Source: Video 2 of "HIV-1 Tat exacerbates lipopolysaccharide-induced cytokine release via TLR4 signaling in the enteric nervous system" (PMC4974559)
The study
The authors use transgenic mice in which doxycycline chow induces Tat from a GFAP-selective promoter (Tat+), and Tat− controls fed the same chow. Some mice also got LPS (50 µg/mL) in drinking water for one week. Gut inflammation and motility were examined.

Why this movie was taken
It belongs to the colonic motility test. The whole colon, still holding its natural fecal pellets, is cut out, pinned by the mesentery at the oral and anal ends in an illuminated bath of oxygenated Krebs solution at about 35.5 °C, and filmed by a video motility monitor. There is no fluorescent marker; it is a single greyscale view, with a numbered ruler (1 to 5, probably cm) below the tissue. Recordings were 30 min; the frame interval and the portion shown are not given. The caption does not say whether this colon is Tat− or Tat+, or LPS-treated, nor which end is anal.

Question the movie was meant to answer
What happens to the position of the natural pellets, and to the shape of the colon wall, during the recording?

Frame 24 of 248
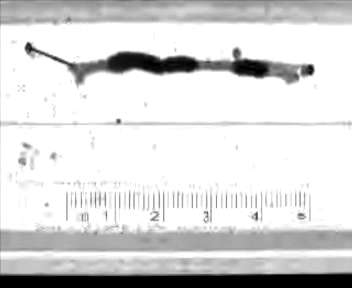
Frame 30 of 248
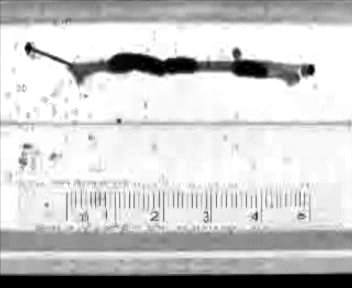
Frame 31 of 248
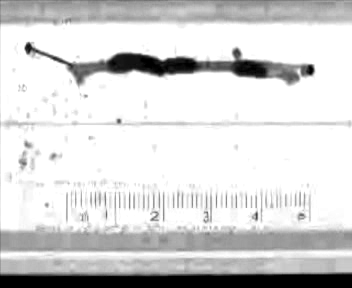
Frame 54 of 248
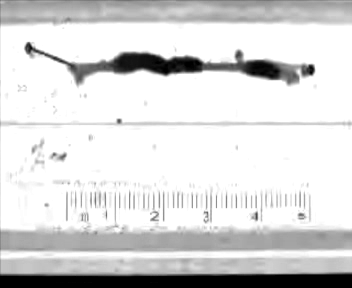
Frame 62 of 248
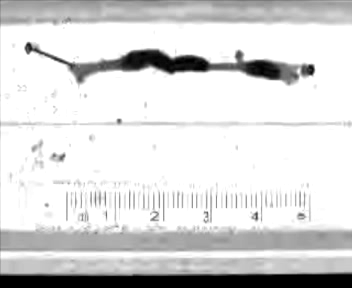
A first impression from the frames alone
One clock of about 23 frames may run through the whole movie, unaffected by expulsion. Frames: oral-tube bows peak near 116, 137, 160, 185, 206 and 232 (21-26 frames apart). The earlier events, a small bow near 22, a bow near 43, a mass arch near 70 and the strong event at 87-98, fall close to the same grid extended backwards (about 22, 45, 69, 92, 115). Only the push near 56 falls off it. My summary claimed regularity only after expulsion. Inference: a steady pattern generator may have run from the start while the mechanical output varied from a tiny bow to full expulsion, and expulsion neither reset nor slowed it. Established knowledge: mouse colonic motor complexes are rhythmic and neurogenic, and their interval can depend on the load. Caveats: the early events differ in type, there are few cycles, and the real period is unknown.

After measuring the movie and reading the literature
Gut's steady beat is clear only after expulsion
In one isolated mouse colon the tube flexed six times at about 23-frame intervals from the moment a pellet left, but before that only some flexes fit the same beat, so a single clock running unchanged through the whole film is possible but not shown.

Two tests the claim needs are missing or went against it. Whether expulsion reset the rhythm cannot be tested, because the pellet left on a beat (113-115). And frame-by-frame tracking found no 23-frame rhythm in the mass before expulsion: its signals peak at 14-15 frames in 7 of 7 windows, although the same method recovers 23 from equally short later windows, even with one beat deleted.

What is clearly seen is a regular rhythm from expulsion on. The oral tube bows in 6 of 6 successive beats (116 to 232), every 23.2 ± 0.3 frames, CV 8%, autocorrelation 0.74. The first of these may be recoil. Duplicate frames recur every 24.4 frames in this file, but also at the same numbers in Video 1, where no 23-frame bowing exists, and the bows slide against them. Background patches do not share the rhythm at this strength.

Earlier, oral bows at 21, 43 and 89 lie within about 2 frames of the same grid: 3 of 4 independent beats. No oral bow occurs near 68; the first reader used an arch of the mass there. A mass push at 57 is in antiphase and an oral bow at 95 was missed by the reader. Chance of the fit ranges from 0.001 to 0.07 with event choice and null. Whether spacing changed depends on what is counted: oral bows alone say no (p=0.57), all merged events lean towards slowing afterwards (p=0.056).

The best explanation is ordinary colonic motor complexes plus local movements evoked by the pellets. PMC7040375 describes both in isolated mouse colon and states that complex frequency does not change through the process ending in expulsion. That is nearly the first reader's idea, for frequency; only phase would be new. Barnes et al. found complexes frequent with pellets and rare in empty colon (PMC4021129), so slowing after unloading stays a live rival. Assuming the clip spans 30 minutes, 23 frames is about 170 s, near a published 183-189 s (PMC8934436).

The source paper reports only expulsion counts for these films; Fig. 7A,B and Fig. S1 are ileal. The supplement legend says the Tat− colon expelled one pellet and the Tat+ colon all, so this is probably the Tat− colon. Video 1, probably Tat+, has irregular events 19-44 frames apart. Two films cannot support any Tat effect. Cause, neural origin and true period are untested.

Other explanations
1. Spacing shortened to about 14-17 frames while the load moved, then slowed to 23 after expulsion. For: mass signals peak at 14-15 frames in 7 of 7 windows; events 43, 57, 71, 88 fit 14.6 frames, rms 0.9 v 5.0 for 23; CMCs are commoner in loaded colon in PMC4021129. Against: only four events, p=0.04 for fitting any period; a shorter period always fits more easily; no slowing in oral bows (p=0.57). About 25%.
2. Irregular pre-expulsion activity that matches the grid by chance, with a regular rhythm starting at expulsion. For: p up to 0.07. About 25%.
3. Reset at expulsion. Exit at 113-115 coincides with a grid beat; the pre-only fit predicts 111.3 and the later fit gives 114.4, within error. Cannot be separated from no reset.
4. The bow at 116 is recoil: it rises as the pellet leaves and the mass slides back. Plausible for that bow only, about 35%; then 5, not 6, bows are independent.
5. Codec or bath artefact: under 3%.

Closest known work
PMC7040375 (opened): nearest. Pellets in isolated mouse colon move by rhythmic CMCs and by separate pellet-evoked reflexes; the Fig. 12 legend says CMC frequencies do not change through the process ending in expulsion, and CMC frequency did not differ on pellet insertion. Same: a steady rhythm with extra local movements and variable output. Differs: inserted pellets with perfusion in that figure; frequency, not phase across one expulsion, is reported in the passages read.
PMC4021129 (opened): same kind of pinned preparation with natural pellets. CMMCs at 1.9/min with pellets, often passing over fixed pellets; rare or absent when empty; one map falls nearly silent after its single pellet leaves. Differs: total emptying; here a large mass remains.
PMC8934436 (opened in part): control CMC interval 183-189 s (proximal, mid colon).
Left as new: only the phase alignment of 3 independent bows before one expulsion with the later rhythm in one colon, which is not established.

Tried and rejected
Duplicate frames as the rhythm: rejected. Bath or pin rhythm: no match of similar strength; one of 145 patches reached 0.33. Tube narrowing as direct sign of contraction: not resolved. Same 23-frame beat in Video 1: absent. My first-draft leaning that spacing shortened before expulsion was lowered after a check (depends on event choice) and a check (reflexes explain the extra events). Could not be run: neural blockers, reset at an off-beat expulsion, true time base, Tat/LPS group comparison.

